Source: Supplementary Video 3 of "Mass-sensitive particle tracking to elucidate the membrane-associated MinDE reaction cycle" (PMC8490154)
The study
The authors develop a way to process interferometric scattering (iSCAT) movies so that single unlabelled proteins can be tracked and weighed while they move on a supported lipid bilayer. They apply it to purified E. coli MinD (an ATPase) and MinE (its activating protein). There are no cells.

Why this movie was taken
It gives example recordings of the two protein conditions. Top panel: 100 nM MinD. Bottom panel: 100 nM MinD plus 100 nM MinE. Both are on a DOPC/DOPG bilayer on glass, with ATP. There is no fluorescence: grey level is scattering contrast (black = 0.004, white = −0.003). A particle appears as a dark spot, with pale surrounds as part of its image; greater contrast means greater mass. For each frame, a sliding median (half-size 60 frames) was used to remove the static background, so only moving features should remain, over grainy noise. The printed clock runs from 0.00 to 1.00 s over 101 frames, about 10 ms apart. Scale bar 1 µm.

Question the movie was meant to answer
What do individual membrane-bound particles look like and how do they move with MinD alone and with MinD plus MinE, and do the two conditions differ in number, contrast or motion of particles?

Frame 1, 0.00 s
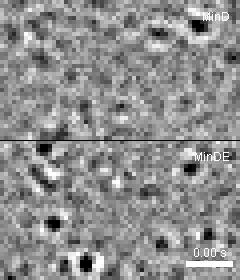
MinD is a soluble ATPase that, when ATP-bound, dimerises and inserts its C-terminal amphipathic helices into membrane, favouring anionic lipids such as the DOPG here. In other work, bound MinD recruits more MinD, while MinE binds the dimers, stimulates ATP hydrolysis and releases MinD to reload with nucleotide. In *E. coli* this cycle drives the pole-to-pole oscillation that keeps division at midcell. At 100 nM the experiment can look beneath such patterns at individual complexes: scattering contrast reports their mass, and movement in the bilayer their diffusion.

Protein is already on the membrane in both conditions. With MinD alone, one strong particle and a weaker neighbour stand out, plus fainter candidates that approach the noise, where small species such as single dimers would be hard to recognise. With MinE, about six or seven distinct particles are present, several as dark as the strongest MinD particle, so this instant shows more high-mass complexes. MinE may add mass by binding MinD or bridging dimers, which need not conflict with its role in release, but contrast alone cannot give composition, and two particles closer than the optical resolution would look like one. One frame cannot establish mobility, lifetime or a lasting difference between conditions.

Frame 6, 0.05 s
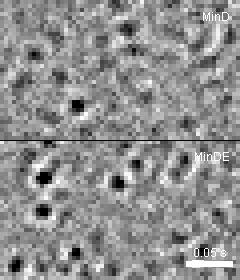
MinE-containing complexes remain on the membrane and move slowly over these 50 ms, while MinD alone moves faster but can still be followed in places. With MinE, three strong particles can be traced through nearly every frame: the two neighbours at the left and one near the bottom. Each moves only about 0.1 to 0.35 µm and at times almost stalls. The strong MinD particle leaves its starting place within 10 ms; a weaker spot about 0.2 µm away could be it, partly covered by the printed label, so loss is not proven. Its weaker neighbour probably persists to 0.03 s, and the darkest MinD spot moves only about 0.1 µm from 0.04 to 0.05 s. Slower motion is expected if complexes with MinE hold more membrane-inserted helices, each adding drag.

In the central MinE region, a pale spot at 0.01 to 0.02 s is probably the negative imprint of a complex that spends much of the surrounding 0.6 s there, before or after, and is subtracted as background. A slowly diffusing particle would leave one without any special binding site. The dark particle there at 0.05 s is therefore not clear evidence of new binding, and contrast can misreport mass when complexes linger.

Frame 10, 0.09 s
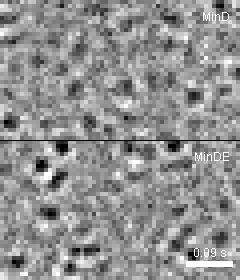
The difference in mobility sharpens: several MinE-containing complexes linger almost in place while MinD alone seems to move fast. With MinE, the lower of the two left neighbours barely moves until it shifts about 0.2 µm in the last 10 ms, and the complex in the bottom-left corner stays put while its contrast strengthens, then falls. That fall could mean lost subunits, but noise or background subtraction could also cause it. Near the upper left, three strong complexes stay distinct, with no sign of fusion. More membrane-inserted helices probably slow such assemblies, though bilayer defects could also hold them briefly.

The central MinE complex holds until 0.07 s, dims and stretches at 0.08 s, and is gone by 0.09 s. It may have moved off, come apart or detached.

With MinD alone, the darkest spot has two possible fates at 0.06 s: a jump of about 0.5 µm to the strongest spot of that frame, or fading in place, since a fainter spot lies within 0.2 µm and can be followed in steps of 0.1 to 0.2 µm to 0.09 s. Only moderately dark spots remain then.

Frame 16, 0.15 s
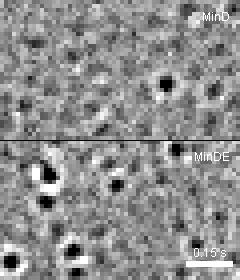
MinE-containing complexes keep lingering, and some now come within each other's optical reach. The two neighbours at the upper left are still separate by about 0.45 µm at 0.14 s, then form one dark, elongated spot at 0.15 s. They may have bound, perhaps through MinE bridging, but close passage would look the same. The complex just below them stays separate and wanders only about 0.2 to 0.3 µm. The bottom-left complex regains strong contrast, so its earlier fading is probably not lasting subunit loss. At 0.14 s a strong central complex stands where one disappeared at 0.09 s, after a weak showing at 0.12 s, and hardly moves by 0.15 s. The old complex may have wandered back, or another may have bound from solution or diffused in.

MinD alone may also form heavy complexes, as one spot matching the darkest MinE ones shows at 0.15 s, although two overlapping particles or a contaminant could look the same. A similar spot lay about 0.3 µm away at 0.13 s, but none is clear at 0.14 s. One fast particle smeared by its own motion, or two different particles, would both fit.

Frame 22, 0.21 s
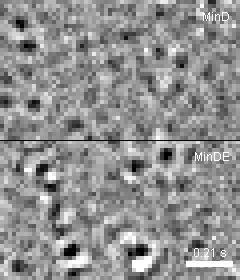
MinE-containing complexes stay mobile but slow, while MinD alone still turns over most of its visible particles quickly. The clearest case is the complex left of centre near the bottom of the MinE membrane: it stays within about 0.1 µm for all 60 ms, and the one near the upper edge wanders only about 0.2 to 0.3 µm. Several anchored helices probably brake them, although a bilayer defect could also slow the near-stationary one.

The elongated upper-left spot does not visibly split again, but nor does it keep a stronger signal, so lasting binding is unproven. It and the complex below approach to about 0.5 µm, remaining distinct. At the lower centre from 0.19 s, a large object with a dark core and bright pale lobes changes shape in every frame and shifts by 0.3 to 0.5 µm per 10 ms, too much for the complexes around it. It is probably a vesicle or aggregate not anchored like them, so its contrast should not be read as protein mass.

With MinD alone, the heavy spot weakens in place by 0.16 s and is unrecognisable at 0.17 s; fast diffusion or detachment could explain this. Several weaker spots are present at 0.21 s.

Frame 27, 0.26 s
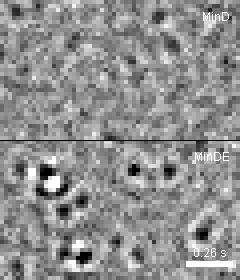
MinE-containing complexes keep lingering while something much faster crosses them, probably in solution rather than anchored by MinD helices. The ringed object travels from the lower centre through the middle to left of centre by 0.25 s, stepping roughly 0.5 to 1 µm per 10 ms and swapping dark for pale. That fits a stray vesicle or aggregate whose changing height shifts its interference phase, so its contrast cannot be read as protein mass. A pale spot with a dark rim at the upper left at 0.26 s may be the same object, or the imprint of a slow complex subtracted as background.

The left one of the two upper complexes stays within about 0.1 µm, and a newly strong one at the right, from 0.22 s, remains within about 0.15 µm. The formerly near-stationary lower complex either hops 0.3 µm at 0.25 s or dims as a neighbour moves in.

With MinD alone, one strong spot moves only about 0.1 µm from 0.22 to 0.23 s, and one at the upper left probably persists from 0.24 to 0.26 s, darkening then fading. MinD can therefore linger briefly without MinE, though most other spots cannot be linked between frames.

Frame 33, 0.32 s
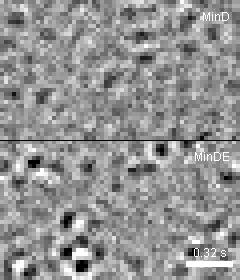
MinE-containing complexes alternate between near-rest and sudden shifts. The right-hand one barely moves until 0.30 s, then weakens abruptly; the fainter spot about 0.3 to 0.4 µm away by 0.31 to 0.32 s could be the same complex after a hop, or a different one after detachment. One upper complex does the reverse, moving about 0.5 µm to the top edge by 0.29 s and staying there. Such pauses do not require pinning: random walks whose steps average about 0.1 µm per 10 ms, as these complexes' steps do, include quiet stretches and occasional longer moves. Drag on a multiply anchored complex is enough, though brief trapping remains possible.

The pale spot at the upper left stays put from 0.26 to 0.29 s, so it is unlikely to be the ringed object still in transit. A second pale spot with a dark ring shows at the centre from 0.27 to 0.29 s, where a dark complex stood at 0.05 and 0.14 s, and both fade at 0.30 s. They are probably background imprints of complexes that spend much of the surrounding 0.6 s there.

With MinD alone, a strong spot at 0.27 s drops to a faint one at the same place by 0.28 s, as a particle losing mass or replaced by another would.

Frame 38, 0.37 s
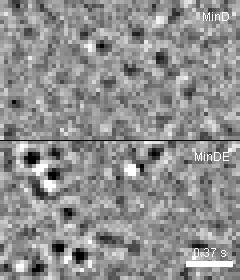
MinE-containing complexes keep wandering slowly, and their own history now marks the background. At the bottom left a pale spot stays fixed for all 50 ms while a dark particle sits 0.2 to 0.4 µm away, as expected when a complex stands aside from a place it occupies for much of the surrounding 0.6 s and the median subtracts its absence. That shows slow motion over a small area but not a favoured binding site, because a freely diffusing complex would leave the same mark. A similar pale place lies beside the upper-left complex. Near the upper middle, pale spots appear at different places more than 0.5 µm apart, so they are not one site; several slow complexes could each have contributed.

Other complexes move little. The one left of centre and the upper-left one wander only about 0.1 to 0.15 µm, and the one at the top edge slightly more. The lower pair drifts slowly and stays separate, with no lasting fusion. Their flickering contrast gives no evidence of subunit loss.

With MinD alone, two strong spots at 0.33 s are no longer strong by 0.34 s, but one right of centre at 0.36 s probably persists to 0.37 s, moving about 0.1 µm.

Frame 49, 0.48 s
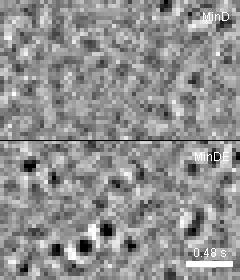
MinE-containing complexes wander off and back over distances of a few tenths of a micrometre. At the bottom left, a dark particle sits beside a pale place at 0.37 s and moves back toward it by 0.44 to 0.46 s as the pale signal fades. That supports reading the pale place as the imprint of this slow complex, but not a local trap: a return over 0.2 to 0.3 µm within 80 ms is ordinary for a diffusing particle. The pale upper-middle place stays fixed to 0.47 s while dark particles crowd beside it, and is gone at 0.48 s.

The complex left of centre, earlier almost stationary, drifts about 0.3 µm by 0.44 s, then probably moves another 0.5 to 0.6 µm toward the lower pair by 0.47 s, through a faint stage at 0.46 s. The pair stays separate; its left member barely moves.

With MinD alone, the right-of-centre spot probably persists to 0.43 s, in steps of about 0.1 µm until a longer last one, and none is clear by 0.44 s. MinD may therefore linger for tens of milliseconds without MinE, though its changing contrast allows replacement by another particle.

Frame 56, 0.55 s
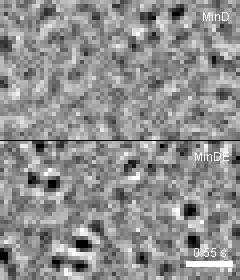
Neighbouring MinE-containing complexes behave independently, so the row they form is probably not one bridged assembly. Three stand in line at the lower left, about 0.5 µm apart, and hold until 0.51 s. By 0.52 s the right one is replaced by a curved smear, perhaps one complex moving during the exposure or several overlapping, and only a weak spot remains nearby. The middle one wanders just 0.1 to 0.15 µm throughout, and the left drifts about 0.25 µm. Differences like these are expected from chance as well as from differences in size, so they do not show pinning.

On the right, the elongated spot at 0.48 s is two complexes too close to separate: two were resolved at 0.47 s and are again at 0.49 s. The lower persists. One or two weaker spots lie above it at 0.50 to 0.51 s, only a smear at 0.52 s, and a strong complex stands about 0.6 µm above from 0.53 s. It could be the same neighbour after a fast move or a new arrival, and nothing shows splitting.

The upper-left pair still stays separate. With MinD alone, particles can be linked for only 10 to 20 ms, at 0.48 to 0.49 s and 0.52 to 0.54 s, although several fairly strong spots are present at 0.55 s.

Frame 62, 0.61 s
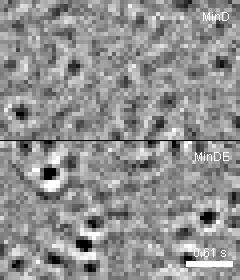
MinE-containing complexes re-form a row at the lower left, but not at the old positions. The new right-hand member, strong from 0.56 s, stands about 0.3 to 0.45 µm from where the earlier one sat, so it is not a refilled site. All three members then stay within about 0.1 µm to 0.61 s. The right-hand member sits close to a place that looked pale at 0.50 to 0.51 s, before it was there. Because the subtracted background is drawn from 0.6 s on either side, a pale place can mark where a slow complex is about to be as well as where it has been; overlapping rings of neighbours can add to it. Members were lost and gained one at a time, so a bridged assembly remains unlikely.

The right-hand pair is freer: the upper complex drifts about 0.4 µm while the lower wanders away from it, again as independent particles.

Pale spots near the centre and at the upper left come and go beside dark complexes and add no firm evidence about binding sites.

With MinD alone, a strong spot appears only at 0.57 s, while one at the upper right probably persists from 0.58 to 0.60 s in steps of 0.1 to 0.2 µm.

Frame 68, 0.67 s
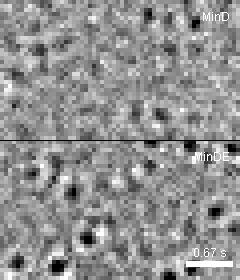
MinE-containing complexes show that quiet and mobile spells belong to the same particles. The right-hand upper one shifts about 0.25 µm by 0.63 s, then stays within about 0.1 µm. The left and middle row members hold, while the right-hand member weakens gradually yet remains recognisable at its place to 0.66 s. It may be losing mass, but a background that increasingly contains it would dim it in the same way. The left member stretches at 0.62 to 0.63 s, perhaps two particles passing, though nothing proves binding. A strong complex appears about 0.5 to 0.6 µm beyond the row at 0.65 s and cannot be followed.

Near the upper middle, a dark particle lies at one place at 0.62 to 0.63 s and at another about 0.5 µm away at 0.64 s, either a fast move or two particles. Pale patches follow nearby at 0.66 to 0.67 s, and they do not need a trap.

The strong upper-left complex is weak by 0.64 s; a strong spot about 0.4 µm away at 0.65 s could be it after a move, or another.

With MinD alone, one lower-left particle probably persists to 0.63 s and an upper one from 0.65 to 0.67 s, again only briefly.

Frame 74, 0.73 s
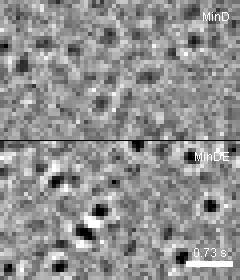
MinE-containing complexes now appear at upper-middle places that were pale shortly before. Pale patches persist there to about 0.68 s; a dark particle lies near the right one at 0.69 to 0.70 s and a strong one at 0.72 s, while another sits at the left one from 0.71 to 0.73 s. The same small area is thus visited repeatedly. A few slow complexes diffusing over it would do that, and would also make the pale imprints, so a fixed trap is possible but not needed.

The complex left of centre stretches from 0.68 s, and a strong neighbour stands about 0.6 µm away at 0.70 s. At 0.71 s only one round, very dark spot remains, and by 0.73 s two strong complexes are again separate. A brief encounter fits, but the neighbour may have left and another arrived, so neither binding nor splitting is shown.

The upper-left complex gives way to several weaker spots at 0.70 s, fades by 0.72 s, and a strong one appears nearby at 0.73 s. Breakup or exchange could explain this.

With MinD alone, one strong upper-left spot probably persists from 0.69 to 0.70 s, then is lost; several moderate spots remain at 0.73 s.

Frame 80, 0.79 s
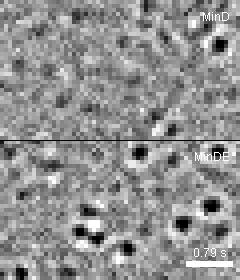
MinE-containing complexes again crowd together without visibly merging. The elongated complex left of centre resolves by 0.75 s into two dark spots about 0.4 µm apart, which then barely move. An assembly may have come apart, but two complexes too close to resolve would look the same, near-black contrast saturates the display, and the fixed pale spot beside them, itself probably an imprint with a dark surround, may deepen both. Mass therefore cannot decide. The complex above the pale spot fades by 0.76 s and recovers nearby by 0.79 s.

Exchange of position also continues. The bottom-left complex probably hops 0.3 µm at 0.79 s onto a place that was pale at 0.73 s, while the upper-left complex leaves by 0.78 s and its neighbourhood then turns pale. Both fit slow complexes moving around within a small area. On the right, one complex stays within about 0.1 µm throughout, and a neighbour that is strong from 0.77 s drifts slowly.

With MinD alone, two strong spots each link plausibly across just 10 ms. Another matches the darkest MinE complexes at 0.79 s, so heavy MinD particles occur but are rarer here.

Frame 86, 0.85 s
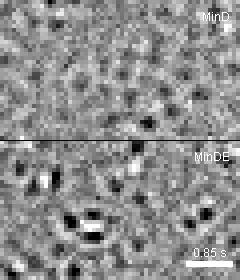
MinE-containing complexes keep changing places over short distances. The bottom-left complex stays where it hopped until about 0.81 s, then leaves; the place is pale by 0.83 s, as the background now holds its recent stay. Its neighbour to the right, strong from 0.80 s, stays within about 0.1 µm.

Left of centre, the pale place persists except at 0.84 s, when a very dark spot sits just below it. An imprint has its own dark surround, so the spots flanking it may be partly ring, and their contrast is a poor guide to mass. The complex below them holds to 0.82 s, then drifts about 0.2 µm and fades, through lost mass or altered background.

The right-hand pair closes from about 0.7 to 0.4 µm but stays resolved, so no binding is shown.

With MinD alone, one central particle probably stays within 0.1 µm from 0.81 to 0.83 s. A strong spot 0.4 µm away at 0.84 s could be the same particle moving faster, or another.

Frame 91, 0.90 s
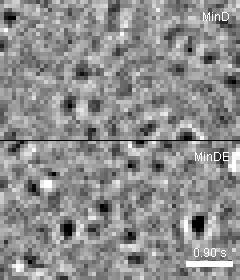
Two MinE-containing complexes on the right have now come together and stayed together, the strongest candidate for association so far. Still resolved at 0.85 s, they form one elongated spot at 0.86 s and a compact, very dark one from 0.87 s that drifts only about 0.1 to 0.2 µm to 0.90 s. MinE bridging of MinD dimers could join them. But two separate complexes this slow, once within the optical resolution of about 0.25 µm, would often stay unresolved for tens of milliseconds by chance. The spot lengthens again at 0.89 s, and saturated contrast prevents a check that their masses add.

Left of centre, the pale place disappears between 0.88 and 0.89 s and holds a weak dark spot at 0.90 s, probably a passing complex or a background that has caught up. The upper flanking spot outlasts it, round and moderately dark, so it was a real complex and not just the imprint's ring.

With MinD alone, the strong lower particle persists to 0.86 s, then is lost; few strong spots remain until 0.89 s, when one at the lower edge appears and persists to 0.90 s.

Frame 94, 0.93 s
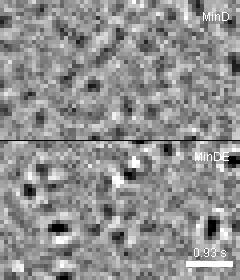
The joined MinE-containing pair on the right keeps moving as one optical spot, which association would explain but does not require. It drifts about 0.35 µm from 0.90 to 0.93 s without resolving into two, so neither partner is fixed to the bilayer. Drag on a larger, multiply anchored assembly could produce such slow motion. Two separate complexes drifting side by side within the optical resolution would look alike, and the spot is again elongated at 0.93 s. One member may also have left unnoticed, since saturated contrast hides any mass loss and a weaker spot appears nearby at 0.91 s.

Elsewhere, complexes continue to move over places they shared before. The pale place at the right edge holds a dark complex by 0.92 s. Near the upper middle, two moderate spots give way to one very dark one at 0.91 s, but that could be merging or one leaving. It then sits between two pale places about 0.5 µm apart at 0.93 s, whose imprints probably distort its contrast.

With MinD alone, the lower-edge particle lasts to 0.91 s and is only faint afterwards; a strong upper spot at 0.92 s possibly persists, weaker, to 0.93 s.

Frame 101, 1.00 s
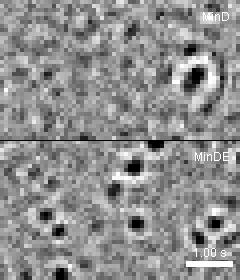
The MinE-containing pair on the right no longer supports stable association. It shortens to one compact spot by 0.95 to 0.96 s, but two strong spots about 0.45 µm apart are resolved at 0.97 and 0.98 s, blur into one elongated spot at 0.99 s and are separate again at 1.00 s. The partner may have separated or a newcomer arrived, and repeated blurring fits close neighbours rather than a bound unit. Left of centre, one complex likewise stretches at 0.99 s and becomes two by 1.00 s: dissociation or an unresolved pair. Earlier pale places again hold dark complexes, at the upper left by 0.97 s and the upper middle by 0.99 s.

With MinD alone, a very strong ringed object enters from the lower edge and travels about 0.35 to 0.5 µm per 10 ms. It is probably a vesicle or aggregate, so such objects do not require MinE.

Over this second, MinE accompanies more, darker and longer-followed particles. Their mean-square displacement grows in proportion to time up to 80 ms, at roughly 0.2 µm²/s, while the MinD particles that can be followed move at roughly 1 µm²/s. Free diffusion slowed by several membrane anchors explains this without general trapping, though the two membranes may differ.

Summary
MinD, an ATPase, dimerises when ATP-bound and anchors to anionic membrane through amphipathic helices. In other work, MinE binds these dimers, stimulates hydrolysis and releases MinD, yet can also stabilise it (PMC10691731). Here individual complexes show that the two conditions differ in behaviour on the membrane. MinD alone gave mostly faint particles, about one strong spot per frame. Roughly half of its strongest spots had a candidate successor within 0.2 µm after 10 ms, but few could be followed beyond 20 to 30 ms (one for about 70 ms, 0.36–0.43 s). With MinE, about six strong complexes were present per frame and some could be followed for 100 ms or more. They moved by free diffusion at roughly 0.2 µm²/s, against roughly 1 µm²/s for the few MinD particles that could be followed. Pale places that later turned dark (0.37–0.46 s, 0.66–0.73 s) do not establish fixed binding sites, because slow free diffusion leaves such imprints in a background drawn from the surrounding 0.6 s. Close encounters never proved stable: a right-hand pair became one spot from about 0.86 s, but two were resolved again at 0.97 s. No steady trend or wave appeared, and individual binding, hydrolysis or release events could not be identified.

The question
The movie answers it partly. Particles in both conditions are compact dark spots with pale surrounds, moving laterally over noise. With MinE there are several times more strong ones throughout. Darker spots imply greater mass, but MinD alone also shows some equally dark ones (0.15, 0.79 s). The 0.55–0.61 s frames show slow MinE complexes; the faster motion and turnover of MinD show at 0.05–0.09 and 0.15–0.17 s. This agrees with the reported very large MinD–MinE complexes that stay longer on the membrane (PMC10691731). The MinD mobility rests on a few short tracks and is uncertain, faint MinD is easily lost, saturated contrast hides masses, background subtraction distorts lingering particles, and there is one short recording per condition.

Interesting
First, MinE-containing complexes diffuse several times more slowly than MinD alone, without clear confinement. More membrane-inserted helices per complex would explain it; for dynamin on a similar bilayer, diffusion falls in proportion to subunit number (PMC8490153). I am confident of the difference, moderately of the cause. Pale places are somewhat more frequent than simple free diffusion predicts, so occasional trapping remains possible. Diffusion against unsaturated mass, with both protein mixes and a tracer lipid on the same bilayer, would test it.

Second, neighbouring MinE complexes meet, merge optically and later resolve (0.71–0.75 s, 0.86–1.00 s). Transient MinE bridging is possible, but complexes this slow also stay unresolved for tens of milliseconds by chance; my confidence is low. Unsaturated mass tracks, encounter durations compared with simulated diffusion, and a dimerisation-deficient MinE would help.

Third, MinD alone occasionally shows heavy or briefly lingering particles (0.15, 0.36–0.43, 0.79 s). The darkest match aldolase–streptavidin spots in a companion recording on the same grey scale, more than a single MinD dimer should give. They may be MinD oligomers, assembled without MinE, but contaminants or overlapping particles remain possible; my confidence is moderate that they exist, low for their identity. Calibrated mass histograms across MinD concentrations, with protein-free and dimerisation-mutant controls, would decide.

